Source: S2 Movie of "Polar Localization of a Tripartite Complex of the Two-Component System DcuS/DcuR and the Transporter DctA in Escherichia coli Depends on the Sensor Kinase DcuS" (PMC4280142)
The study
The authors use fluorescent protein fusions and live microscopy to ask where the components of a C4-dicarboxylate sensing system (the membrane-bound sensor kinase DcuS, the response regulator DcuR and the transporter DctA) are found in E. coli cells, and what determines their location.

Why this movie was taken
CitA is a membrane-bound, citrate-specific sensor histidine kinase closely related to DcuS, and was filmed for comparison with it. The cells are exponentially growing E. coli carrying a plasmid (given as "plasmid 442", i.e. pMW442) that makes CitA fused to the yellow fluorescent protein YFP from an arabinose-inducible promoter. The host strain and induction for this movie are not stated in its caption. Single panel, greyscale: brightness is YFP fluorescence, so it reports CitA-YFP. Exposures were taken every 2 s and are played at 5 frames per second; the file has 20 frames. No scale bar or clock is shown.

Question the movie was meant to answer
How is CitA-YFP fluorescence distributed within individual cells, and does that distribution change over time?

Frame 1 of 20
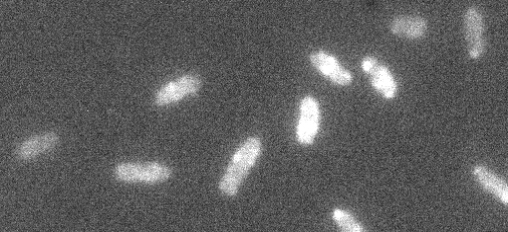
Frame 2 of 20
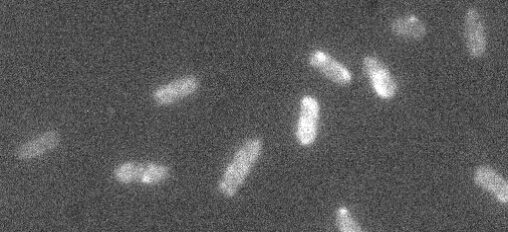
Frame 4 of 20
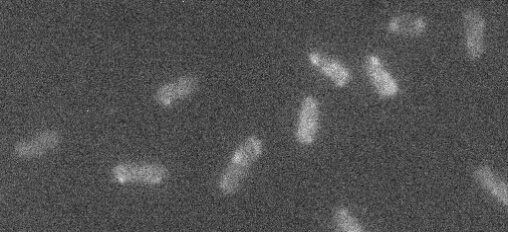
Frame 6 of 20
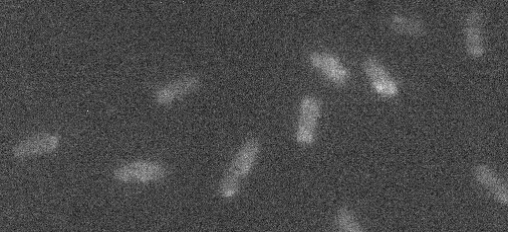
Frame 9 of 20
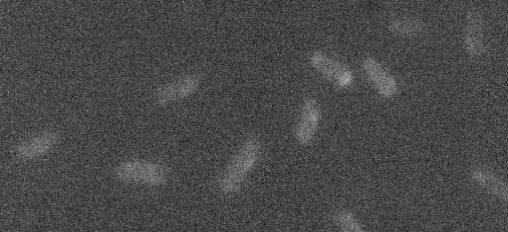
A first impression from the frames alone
CitA-YFP enrichments as wide as a pole are rebuilt at new sites between 2 s exposures, faster than slow cluster diffusion predicts, yet the pool never evens out. Seen: one pole holds a compact focus in frame 1, lacks it in frame 2 and has a spot again in frame 4, and the opposite end is bright in frames 5-6. Another rod gains a strong polar spot in frame 3 and loses most of it by frame 4. These are early frames with good signal, so noise alone is unlikely. Established: ordinary inner-membrane diffusion covers only a fraction of a cell length in 2 s. New synthesis and YFP maturation are slower still. Inference: slow clusters should still be near their last position, and fast single molecules should average to an even pool. The movie shows neither. Candidates are a few fast multi-YFP particles (possibly cytoplasmic aggregates or cleaved YFP bodies), assembly and dispersal of kinase groups within 2 s, or rolling and tilting that brings fixed patches into and out of focus.

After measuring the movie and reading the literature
Sensor protein spots hop around bacterial cells
In living E. coli, bright spots of a citrate sensor change place between one picture and the next at a pace that ordinary drift in the membrane, together with rocking of the cells, can account for, so nothing unusually fast needs to be assumed.

The tests that would settle the cause (fixed cells, a membrane marker, faster frames) are not available, so what follows separates what is seen from what is inferred.

SEEN. CitA, a citrate sensor in the inner membrane, shows bright patches that change place between exposures. In 10 of 10 cells the brightness pattern is largely forgotten in one interval (correlation 0.36 or less, mean 0.17±0.04). The named spots are there: the focus of the right-hand bright cell in frame 1, its opposite pole in frame 5, the left rod's pole in frame 3. In 11 of 12 cell-frames picked by eye they stay 6-14 noise SD high after shift, rotation and defocus are removed. The left rod's spot may have stepped inward rather than vanished. DcuS in S1 Movie flickers likewise in 3 of 3 isolated cells.

INFERRED. The claim that this is too fast for clusters is not supported. Simulated particles on a rod-shaped membrane give the same one-interval correlation at roughly 0.03-0.1 um2/s, within or near the 0.05-0.40 published for mobile foci of a simple E. coli membrane protein. A smooth pool plus four to eight brighter carriers holding 15-20% of the signal gives similar spread and skew and never evens out.

AGAINST this reading. Shape modes absorb 59% of the excess variance, against 17-18% in simulated diffusion and 82% in simulated rocking, so diffusion alone is not enough and rocking or focus contributes. The two-interval correlation (-0.12±0.05) is lower than simulated. Skew falls to 0.43 after mode removal and is only 0.22 in S1. The strongest peak in one cell moves more than 1 um in 3 of 5 steps, so several particles, rocking or real regrouping must be involved. Polar FRAP is about tenfold slower than the flicker would imply. The text gives 200 ms for S1 where captions give 2 s. The speed is therefore only an apparent value.

PAPER. It reports transient polar accumulation and moving molecules for DcuS, and extends the dynamics to CitA by analogy and FRAP. Fig 1E matches frame 5 by eye, and its arrowed cluster is not there one frame earlier. All figures naming CitA were opened.

I rate mobile assemblies plus rocking at about 65%, rocking alone 17%, rapid assembly 9%. What remains new is a number for CitA and the transience of the illustrated spot: reported, ordinary behaviour with an over-strong interpretation.

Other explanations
1) Rocking, tilt or focus of fixed patches as the whole cause: 17%. For: shape modes take 59% of excess variance (77% with tilt) against 17-18% (about 31% with tilt) in diffusion simulations; cell shares of field signal wander (cell 7 0.66 to 1.34, cell 5 1.23 to 0.84), which uneven focus or illumination could cause. Against: 11 of 12 chosen cell-frames keep 6-14 SD peaks; skew 0.80 against 0.18 in simulated rocking; a fixed spot in S1 stays put by eye. Only one rocking model was tried.
2) Real assembly and dispersal of kinase groups within 2 s: 9%. Fits the long jumps in cell 4. Not required, and the movie cannot separate it from movement of several particles in and out of focus.
3) Cytoplasmic aggregates or cleaved YFP bodies: 7%. DcuR-YFP aggregates look compact and recover poorly in FRAP; a small mobile body is not excluded.
4) Noise, bleaching or codec: under 2%. Excess exceeds the noise estimate in every frame 2-12, nine-fold in frame 2 and 1.4-fold in frame 12.
5) New synthesis or YFP maturation: too slow (established knowledge).

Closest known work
Nearest: PMC4280142 (opened, source): same behaviour stated for DcuS, extended to CitA by analogy and FRAP. What is left as new is only the measurement for CitA (lag-1 0.17±0.04 in 10 cells) and that the spot arrowed in Fig 1E is transient.
PMC4276291 (opened): weakly induced helix1021-GFP forms mobile foci, 30-70 GFPs each, no positional bias, D 0.05-0.40, mean 0.2 um2/s; foci merge into an even glow at high expression. Same kind of behaviour; different protein, TIRF at video rate, tracked directly.
PMC3795677 (opened, passages): mYFP-tagged E. coli sensors including CitA surveyed; TorS and EvgS cluster. No seconds-scale motion in the passages read.
PMC4780735 (opened, passages): BaeS clusters form and disperse with copper and chelator, images about 300 s apart; slower and stimulus driven.
PMC9429925 (opened, passages): single-molecule tracking of DcuR, not CitA.
PMC5147803 (abstract only): confined mobility of TonB and FepA.
The 2008 DcuS/CitA polar accumulation paper (cited as ref 20) was not found in the open search and not read.

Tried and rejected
Pure noise. Whole-field drift. Saturation as the source (flicker continues in nearly unclipped frames 3-9). Equal single emitters (wrong skew, no rise of CV on bleaching; weakened because rocking also gives a flat CV). Three particles carrying 20-30% (CV 0.34-0.51, too large). Rocking alone, rejected as less likely, not excluded. Diffusion alone with no rocking: rejected, since it leaves 82-83% of variance after mode removal and the data leave 41%. Individual tracking not attempted: spot identity is ambiguous at this interval.

